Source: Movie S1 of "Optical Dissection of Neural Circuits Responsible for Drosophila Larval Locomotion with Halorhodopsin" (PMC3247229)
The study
The authors made Drosophila lines expressing halorhodopsin (eNpHR), a chloride pump driven by yellow light that is meant to silence neurons, and used them to study the circuits behind larval crawling, a wave of muscle contraction that runs from tail to head.

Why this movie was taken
It is a basic behavioural test of the tool. The third-instar larva carries OK6-Gal4 and UAS-eNpHR, so eNpHR (fused to YFP) is made in motor neurons; larvae in these experiments were fed all-trans retinal, the cofactor eNpHR needs. An intact larva moves freely on a plate under a stereomicroscope. Yellow light (540-580 nm, normally 20 mW/mm2) is applied to the whole body for several seconds, then switched off. Single greyscale view; grey levels show the body, not neuronal activity. Captured at 30 frames per second, but many frames in the file are repeats, so playback timing is uncertain. No clock or scale bar is visible in the first and last frames; the times of light on and off are not given.

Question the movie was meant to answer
Do the larva's movement and body shape change when the light is switched on and when it is switched off, and if so, how?

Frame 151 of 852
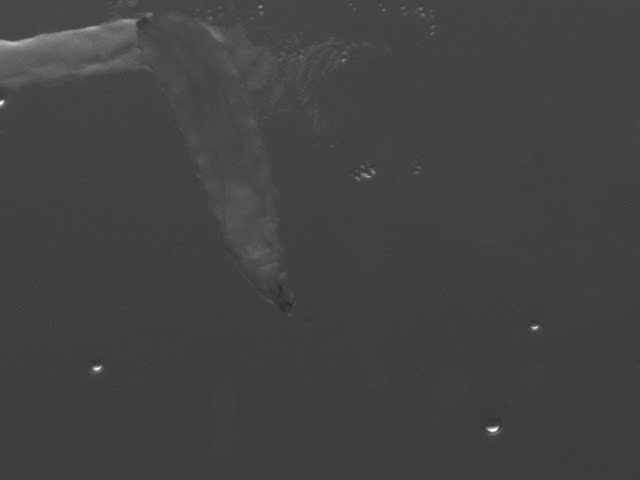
The system is an intact third-instar larva whose body works as a fluid-filled tube. Segmental body-wall muscles press on the hemolymph inside a flexible cuticle, so shortening one region stretches or stiffens others. In normal crawling, central circuits activate motor neurons segment by segment from tail to head; their glutamate release contracts each segment's muscles in turn, and the mouth hooks help anchor the front. Here OK6-Gal4 puts eNpHR in the motor neurons, the final common path to muscle. With retinal bound, yellow light should drive chloride inward, hyperpolarize these cells and cut the drive to muscle. The experiment asks whether the wave then stops, whether the body loses its muscle-held shape, and whether both return when the pump is off.

At this moment the larva is long and slender, tapering to a narrow end with a dark spot that is probably the mouth hooks, so I take this as the head. Fine folds across the front suggest the cuticle there is partly gathered, as when anterior segments shorten, though one still cannot show a travelling wave. The elongated form fits a larva with working muscle tone, probably before illumination, but the light state is not shown. The paler cylinder meeting its other end may be a second larva; its identity is uncertain.

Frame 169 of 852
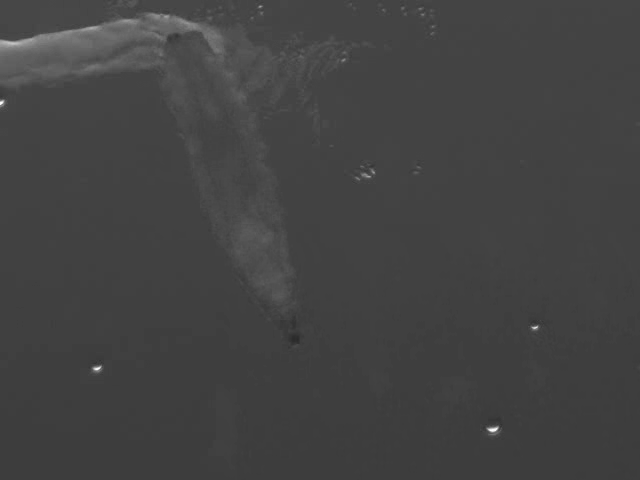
The larva is crawling, so its motor neurons are still driving muscle in a coordinated way. Its head holds almost still at first, with the front end blunt and the dark mouth hooks set back from the tip. Then the hooks come to the tip, the gathered front cuticle smooths out and the head reaches forward into a narrow point. The tail creeps early and makes most of its advance during that same later phase, so body length hardly changes; each end gains about a tenth of it.

The body wall of the front half shifts headward first, as a wave arriving there would make it do. The contents along most of the trunk then slide forward together with the tail while the mid-body wall barely moves. In other larval studies head and tail move together like a piston when a wave reaches the head, and this starts the next stride (PMC9199175). The paired advance fits that, with the hooks probably releasing to take a new hold, and the next wave is just beginning in the wall near the tail. This argues against effective silencing now and gives a baseline for illumination.

The paler cylinder stays still and more of it is uncovered as the tail leaves, so it is more likely the larva's crawl track than a second larva.

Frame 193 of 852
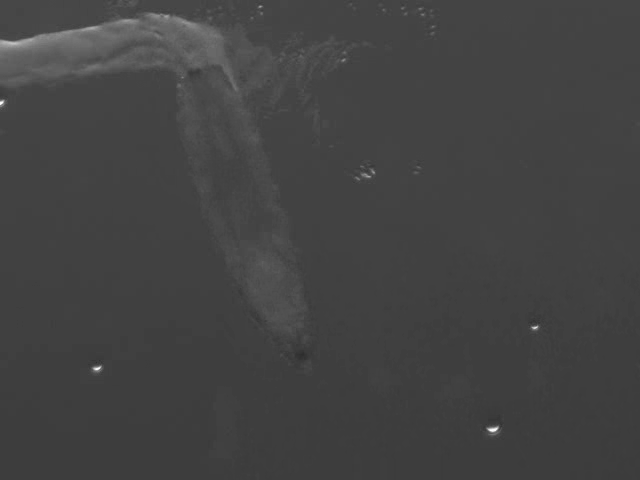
The larva carries the wave begun at its tail up to its head and then starts a second stride, so the central rhythm and its motor neuron output are still working and silencing is not evident. The head again holds its place for most of the interval, probably anchored by the mouth hooks. Meanwhile segments of the body wall step headward one after another, from the posterior third through the mid-body, until pale cross-folds gather just behind the head. This is the tail-to-head wave, seen as successive shortening of segments.

The tail slips back slightly at first, then advances quickly as the wave reaches the front. Partway through that advance the front is blunt and the hooks are indistinct, as if being released or drawn back. The head reaches its new position only afterward, when the tail is well forward. This refines the earlier "paired" advance: here the tail leads and the head follows closely, consistent with tail contraction pushing the internal contents forward, which again move with it along most of the trunk. Body length stays nearly the same, so muscle tone appears intact. The pale strip stays fixed and is uncovered further, which strengthens the crawl-track reading.

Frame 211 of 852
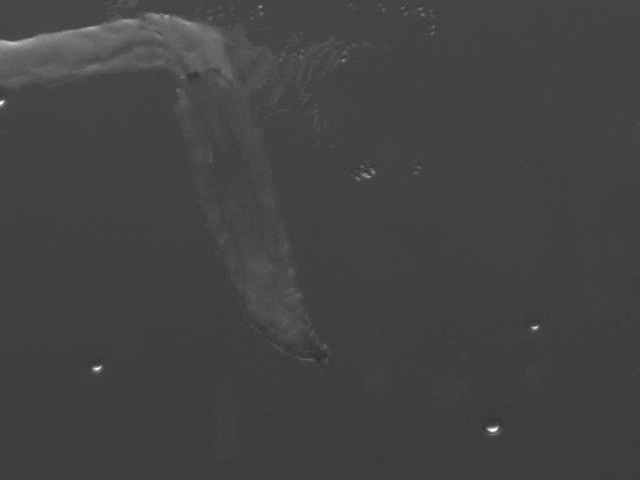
The larva bends its head to one side while the wave of its latest stride is still travelling along the trunk, so its motor neurons add steering at the front to the rhythm behind. The tail finishes a small advance at the start, then slips back almost as far, and the contents of the trunk drift back with it. The head reaches slightly forward, then swings sideways with the dark mouth hooks at its tip. Meanwhile the body wall shortens in sequence from near the tail toward the mid-body, more clearly along one side. By the end, cuticle folds lie on the inner side of the bend and the outer margin is smooth and stretched.

That asymmetry suggests the anterior muscles are shortening more on the inner side, probably because motor neurons there are driven harder than their opposite partners. In other larval studies, larvae sweep their heads like this between runs of crawling (PMC3156121). The tail's backward slip is probably a loss of grip or a recoil from the head's reach.

The turn is gradual and body length is nearly unchanged, so the loss of forward progress is not evidence of silencing. The bend and the moving wave instead imply active, patterned motor drive. A response to light onset cannot be excluded.

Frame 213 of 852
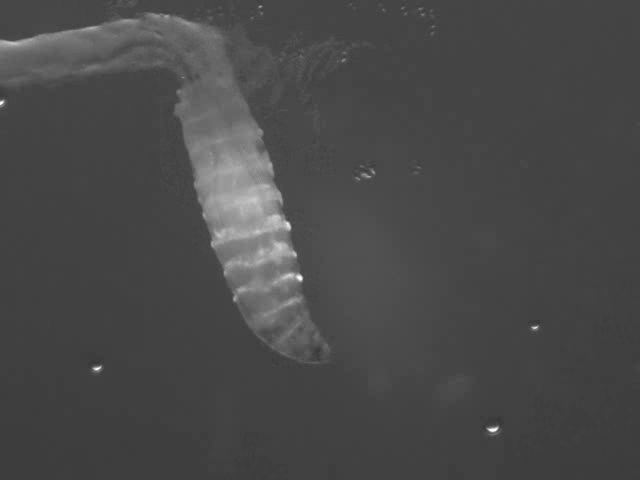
The yellow light has almost certainly just come on, so the motor neurons' eNpHR should now be pumping chloride inward, but the body has had almost no time to show the result. The larva brightens abruptly between one frame and the next and then stays bright, with a diffuse glow on the plate beside it. This is most likely reflected stimulus light and does not report neuronal activity.

The lighting exposes pale transverse ridges at regular intervals, probably segment borders and cuticle folds, so they are not evidence of a new contraction. The head keeps its bend and the tail its place, with no clear shortening. The trunk looks slightly wider, but its margins were too faint before to call this muscle relaxation. Hyperpolarization could already be under way, since loss of muscle tension should lag behind it.

The head turn came before this onset, so it now looks spontaneous, and the earlier strides serve as the pre-light baseline.

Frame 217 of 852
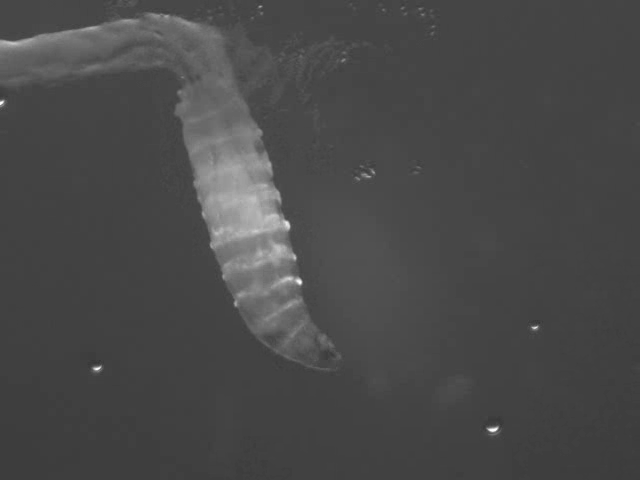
The larva's front end lengthens while its tail stays put, the first shape change since the light came on. The head tip moves forward along its bent heading, carrying the mouth hooks with it. The anterior segment borders shift slightly toward the head, the mid-body ridges soften, and the bend opens a little. The trunk does not visibly widen.

This could be an early loss of muscle tension. As eNpHR hyperpolarizes motor neurons and glutamate release falls, the shortened anterior muscles would slacken. Stored elastic strain in the cuticle and pressure in the hemolymph could then extend the head, and fading of the one-sided contraction would open the bend.

An active head reach fits equally well, because the larva made similar reaches before the light, and a few frames cannot separate the two. The head's movement shows only that the body is not yet still. Repeated frames make its latency after light onset unreliable.

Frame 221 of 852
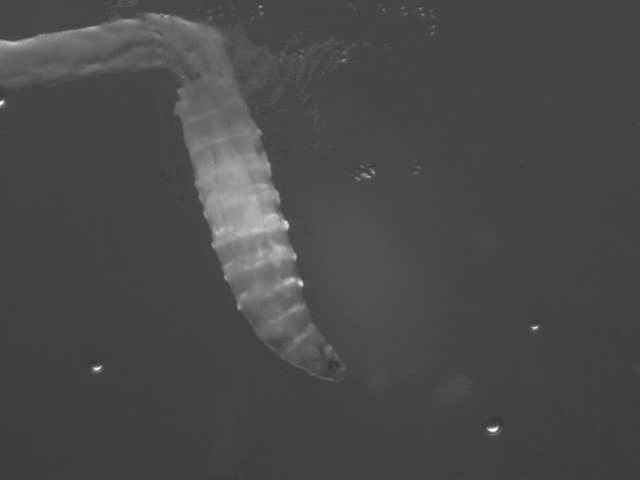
The larva's front end keeps lengthening and straightening, as the one-sided contraction that bent it gives way. The inner side of the bend stretches more than the outer: the cuticle between the last bright border on that side and the mouth hooks lengthens clearly, while the outer margin gains less. The head tip therefore moves forward and turns back toward the trunk's line. The advance is smooth, and the tail and posterior segments stay in place, so no new stride is pushing from behind.

Greater lengthening on the side thought to be contracted strengthens the relaxation reading. Falling motor drive would let those muscles slacken, while hemolymph pressure and elastic cuticle extend the head. eNpHR silencing could cause this, but so could the larva ending its head sweep by itself or contracting the opposite muscles.

The change is not confined to the bend. The trunk begins to narrow, by about a twentieth at mid-body, as the front half lengthens. A tube of nearly constant volume must become thinner as it becomes longer, so this fits longitudinal muscles slackening over a larger part of the body, or fluid moving toward the head. Contraction of circumferential muscles could narrow it too.

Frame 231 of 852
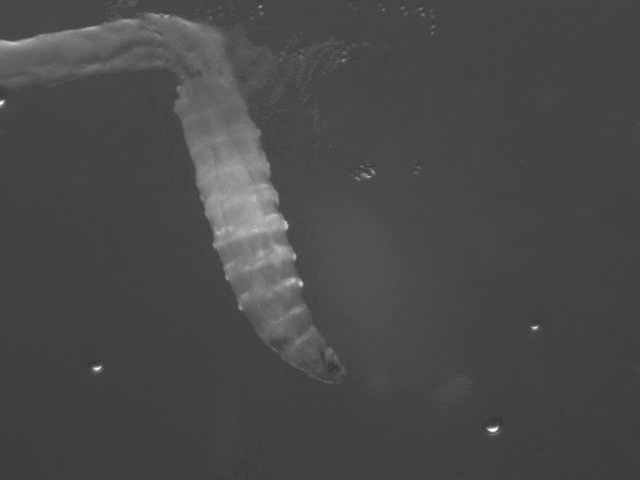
The larva has almost stopped moving: the head's extension slows to a tiny residual drift, the tail and trunk hold their places along the body axis, and no new stride begins. The segment borders keep nearly the same spacing, and the outer margin of the bend just behind the head looks slightly flatter. The trunk narrows a little more and then settles, about 7% thinner at mid-body than when the light came on, while the body is almost a tenth longer, partly because its bend has opened. It is now longer than at any moment of the strides seen before the light.

This stillness is what falling motor neuron output should produce. With eNpHR holding the cells hyperpolarized, too little glutamate would reach the muscles to launch a wave, and the body would settle where cuticle elasticity, hemolymph pressure and friction with the plate balance. The leftover bend therefore need not mean active contraction, although some remaining muscle tone could also hold it.

The interval is shorter than those in which I followed the earlier strides, so a spontaneous pause after the head sweep remains possible. A long, thin body fits reduced longitudinal tone, but the trunk does not sag, so complete loss of tone is unproven. Stillness that lasts while the light stays on would favour silencing.

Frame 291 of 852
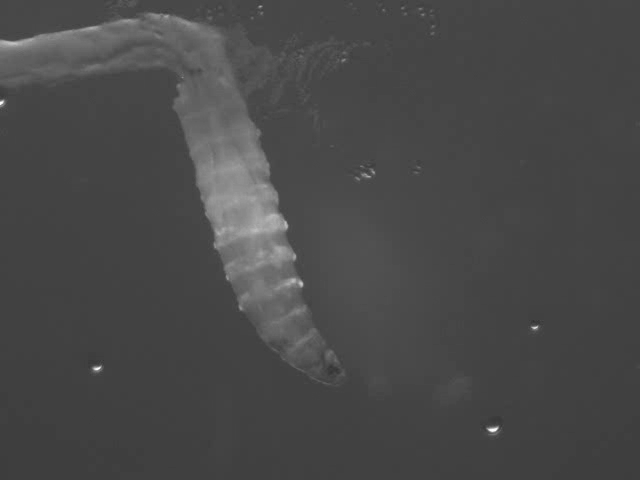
The larva stays immobilized under the light: no tail advance, contraction wave, head sweep or mouth-hook stroke appears, and the segment borders hold their spacing. The head tip creeps forward only marginally. The glow on the plate persists, so the light is probably still on. This pause spans more than twice the frames in which I followed a full stride before illumination, although repeated frames blur its true length. It therefore strengthens the silencing reading and makes a brief pause after a head sweep less likely.

With eNpHR still pumping chloride into the motor neurons, the central circuits may still produce a rhythm, but too little would reach the muscles; body movement cannot tell whether that rhythm continues. The trunk still neither widens nor flattens, and the front keeps its curve. Cuticle stiffness and hemolymph pressure could hold this shape in relaxed muscle, so immobility does not prove complete loss of tone. A freezing response to bright light is also possible; recovery at light-off would show reversibility but would not exclude it without a control larva.

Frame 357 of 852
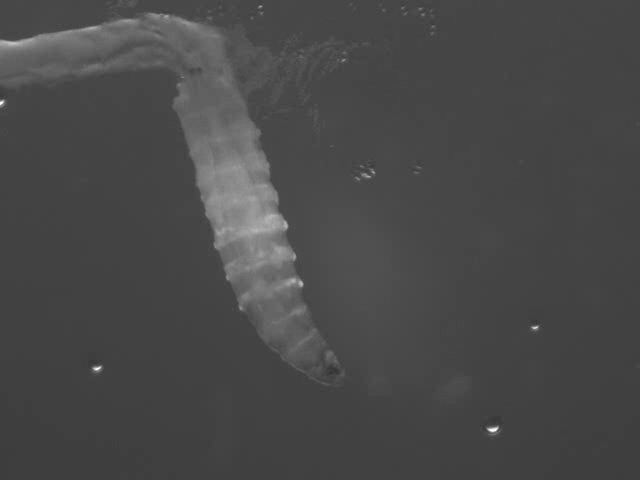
The larva remains immobilized, which fits a block of motor neuron output that is holding without visible escape. The tail, segment borders and mouth hooks keep their places, no contraction wave or head sweep starts, and the persistent glow on the plate suggests the light is still on. The stillness now spans about five pre-light strides, so an ordinary pause looks still less likely, although a freezing response to light does not.

The body neither lengthens nor narrows further, so nearly all the visible shape change came soon after light onset. The cuticle, hemolymph pressure and any remaining muscle tone have probably reached a mechanical balance. The block need not last indefinitely: in another larva of this genotype from the same study, movement resumed after roughly 13 s of playback with the light still on. A declining halorhodopsin current could explain such escape; if the current declines here, enough still remains to prevent visible movement. Slight changes in mid-body brightness are too small to count as muscle twitches.

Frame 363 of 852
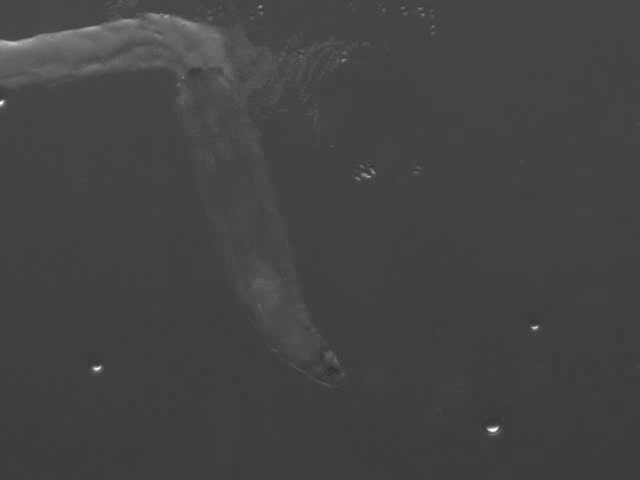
The yellow light has almost certainly just gone off, so the motor neurons' eNpHR should have stopped pumping chloride, but the larva has not yet visibly moved. The body drops abruptly to about its dim pre-light appearance and the glow on the plate vanishes with it, confirming that the light had lasted through the stillness. The mouth hooks and head tip hold their places, the front keeps its curve and the tail end shows no advance. The segment borders fade because they lose their illumination, so their disappearance does not report muscle relaxation or contraction, and small width changes cannot be judged.

In other preparations, halorhodopsin current ends within milliseconds of darkness, so the motor neurons are probably already returning toward rest and regaining responsiveness to central drive. Muscle tension and a coordinated wave would take longer to rebuild. Chloride left in the cells might alter inhibition briefly, but nothing here tests that. The next frames should show whether movement returns.

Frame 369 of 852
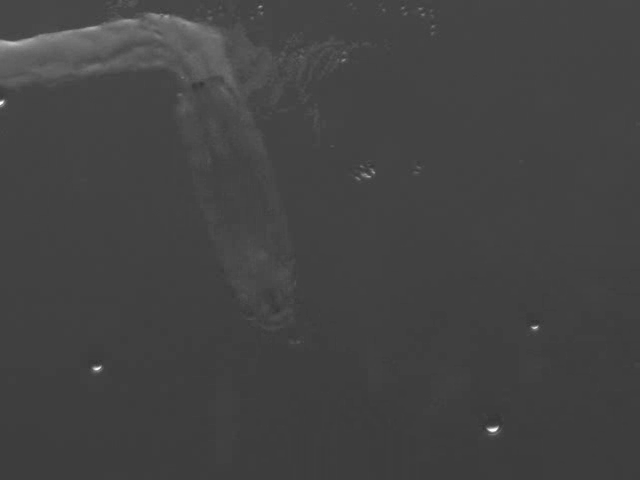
The larva's muscles contract at both ends almost as soon as the light goes off, so motor output does more than resume: it overshoots. After a brief hold, the head pulls back first and fastest, its curved front straightening and becoming blunt as the mouth hooks are drawn in and cuticle folds gather around them. The tail advances less, mostly slightly later. The body loses roughly a quarter of its length, unlike the pre-light strides, which barely changed it. The ends converge, so this is not a tail-to-head wave.

Many motor neurons probably fire nearly together. Release from hyperpolarization could cause rebound firing, because sodium and calcium channels have recovered from inactivation; chloride loading may also weaken inhibition, or central drive may simply break through. The larva could also be startled by sudden darkness, so a control is needed. The shortening suggests the muscles had been slack under the light. My previous note expected tension to rebuild more slowly; it returned within a few frames.

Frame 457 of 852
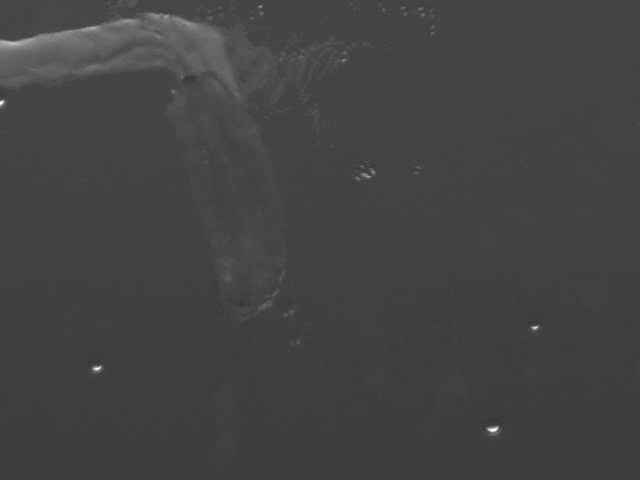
The larva shortens further, then stays contracted and does not resume crawling, so motor drive has returned before an effective tail-to-head rhythm. Early on the head draws back more and becomes blunt, leaving the body about a third shorter than it was under the light. The head then swings to one side. The front squares off and briefly extends to a small point with a dark tip, probably the mouth hooks, before it slowly withdraws and rounds again. The tail, after a last small advance, slips slightly backward instead of leading a stride, and then holds. Body length stays close to its shortest value.

This sideways probing shows that patterned, asymmetric motor output to the anterior muscles is back. The shortening outlasts several pre-light strides in frame count, so a brief rebound burst alone is unlikely to explain it. Maintained firing is more likely, perhaps from central drive, sensory feedback or chloride-weakened inhibition. In other studies, startled larvae hunch, back up and sweep their heads, so a reaction to the light change remains possible. Repeated frames make the duration uncertain.

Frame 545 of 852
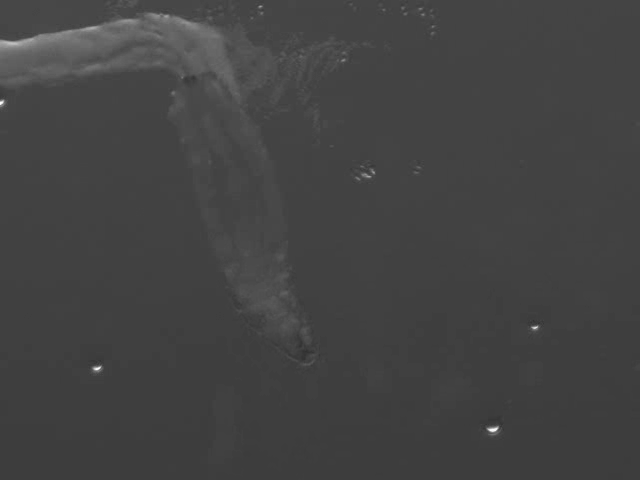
The larva releases its sustained contraction from the front, so the drive holding its anterior muscles short is fading or being redistributed. The blunt head first skews to one side, and the mouth hooks come out at that corner. The head then reaches forward, quickly at first and slowly afterward, drawing the front into an oblique taper. The body regains much of its lost length, but the tail stays put, so this is not yet a stride.

As the longitudinal muscles slacken, hemolymph pressure probably pushes the head out. Folds on the inner side of the bend and a smoother outer margin suggest that muscles on one side stay more active, consistent with a steered reach.

The gradual release fits motor neurons settling after the post-light overshoot, through recovering inhibition or waning startle; the movie cannot separate these. Because this extension occurs in darkness, the similar lengthening after light onset is weaker evidence of silencing than the long immobility.

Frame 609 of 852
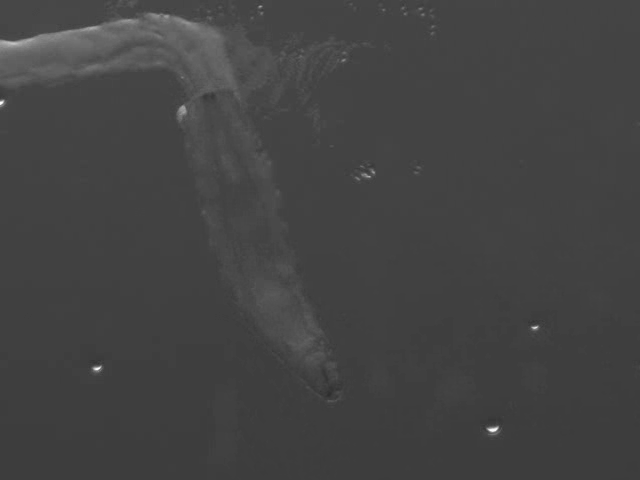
The larva's motor system moves from lengthening the body toward crawling again. The head first gains ground in small, uneven steps while the tail only creeps. The dark mouth hooks alternately reach the tip and sit back from it, and folds shift across the front. This suggests the hooks are being protruded and drawn back to take new holds, while further release of the longitudinal muscles lets hemolymph pressure lengthen the body. It becomes about as long as it was under the light, so such a length alone does not prove motor silencing.

Near the end the order reverses: the tail, after a slight start, moves forward quickly and uncovers more track while the head holds or draws back a little. Body length falls only slightly, unlike the large two-ended shortening after light-off. Posterior muscles are probably contracting to begin a stride, with the hooks perhaps anchoring the front.

This matches the tail-led phase before illumination, so the rhythm appears to be re-forming well after muscle drive itself returned. Until a wave reaches the head and the head steps forward, the stride is incomplete.

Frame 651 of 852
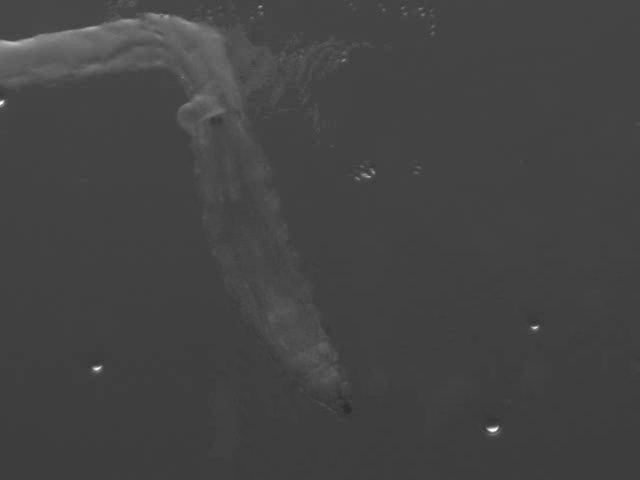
The larva completes the stride it had begun, and a contraction wave now travels the length of its body, so a working crawling rhythm has returned to its motor neurons. The tail moves forward quickly first, the trunk's contents move with it, and the mouth hooks reach the tip. The tail then slips back a little and nearly stops. During this hold, segments of the body wall step headward in turn from near the tail, past the mid-body, until folds and small bulges gather along the sides just behind the head. The passage takes about 30 frames, close to one second at nominal speed.

As the wave reaches the front, the front becomes blunt with indistinct hooks, probably as they release, and then extends to a dark-tipped point. The tail glides forward slowly over the same frames, by much less than at the stride's start. This looks more like the paired head-and-tail movement that ends a stride than a new one, since no second wave has left the tail. The two ends are coordinated again instead of shortening together.

Net progress is modest, and the head gains less than the tail. Recovery shows the immobility was reversible and argues against lasting damage to motor neurons or muscles. A behavioural reaction to light could also reverse, so specificity still needs a control.

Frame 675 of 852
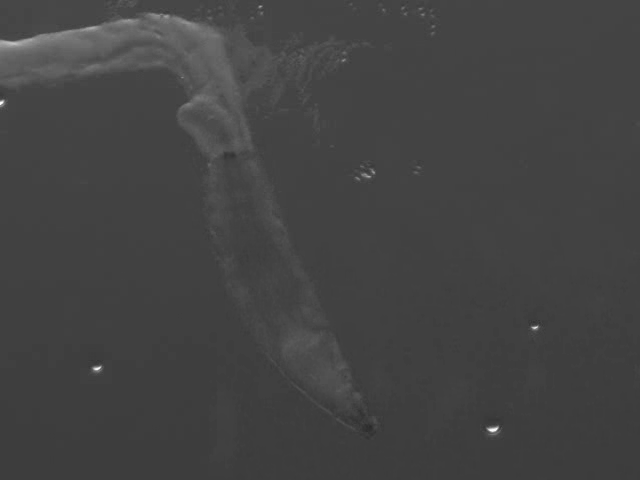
The larva finishes one stride's head step and begins the next at its tail, so the restored rhythm is now repeating. The head moves forward first while the tail holds, slightly lengthening the body. The head then nearly stops, and the tail, marked by paired dark spots that are probably the posterior spiracles, starts slowly and advances quickly, uncovering more track. Body length falls slightly from its brief peak, again without the large two-ended shortening after light-off.

As the tail advances, a pale patch behind the head shifts forward more than the head tip does, and the folded front becomes smoother. If that patch is gut or another internal organ, posterior muscles are pushing contents forward before the head steps, as other larval studies describe; shifting cuticle could look similar.

Well-ordered drive to opposite ends of the body suggests motor neurons follow central commands again, so any residual effect of chloride loading no longer prevents stepping.

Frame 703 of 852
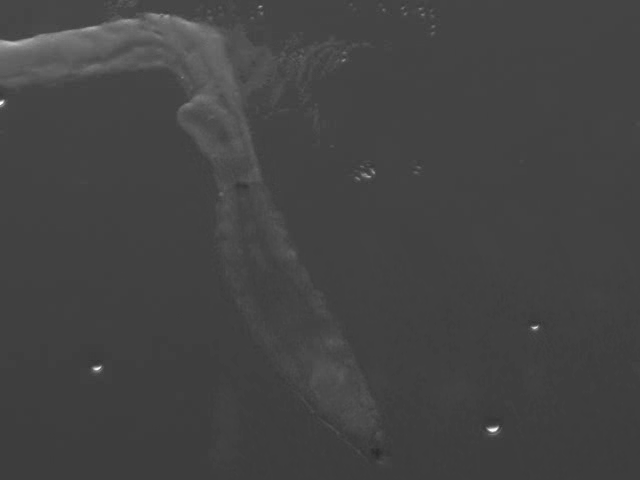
The larva completes another coordinated stride, and its contraction wave can be followed along the body wall into the anterior segments. The mouth hooks make a tiny reach, slip back slightly and hold, while the tail stays almost still. During this hold, segments on one side shorten in turn through the mid-body, and bright folds and bulges then shift headward until they lie just behind the hooks. Successive segments, not only the two ends, are therefore taking part.

Next the tail moves forward, slowly and then quickly. The front becomes blunt with the hooks indistinct, probably as they release, then extends to a dark-tipped point. The pale internal patch blurs as the folds pass and reappears farther forward, consistent with posterior muscles pushing the gut ahead, though shifting cuticle remains possible.

The tail gains about a tenth of a body length and the head somewhat less, so overall length changes little. Motor neurons therefore seem able to relay segmental timing again, as well as drive the two ends, which strengthens the evidence for reversible immobility.

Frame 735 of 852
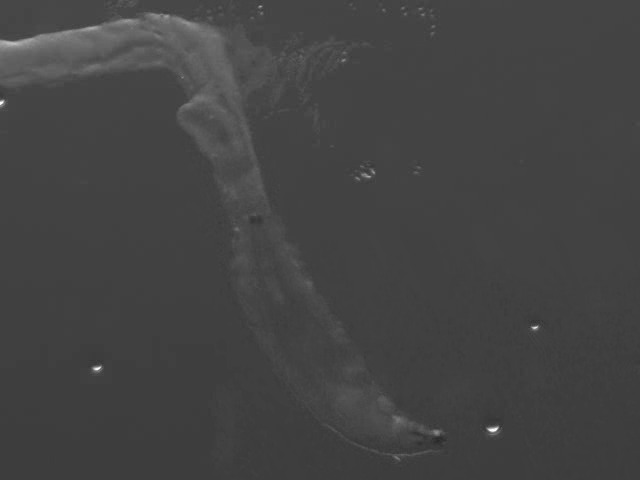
The larva now steers while it strides, so its motor neurons are carrying a left-right bias on top of the tail-to-head rhythm. After a small tail advance, the head reaches forward and slightly to one side, then holds or slips back a little while the tail stays nearly still. During this hold, bright folds gather along that same side just behind the mouth hooks, as the contraction wave probably reaches the anterior segments. The tail then advances, slowly and then faster; the front becomes blunt, and the head quickly extends sideways to a dark-tipped point.

The body ends curved, with folds on the inner side and a smooth, rounded outer margin, but length along it is little changed. Stronger drive to inner anterior muscles probably makes the bend, while posterior contraction and hemolymph pressure help push the head out. Before the light, the sweep came with the tail nearly still; here stepping and turning combine. This suggests recovery includes side-specific control, although turning alone could be spontaneous.

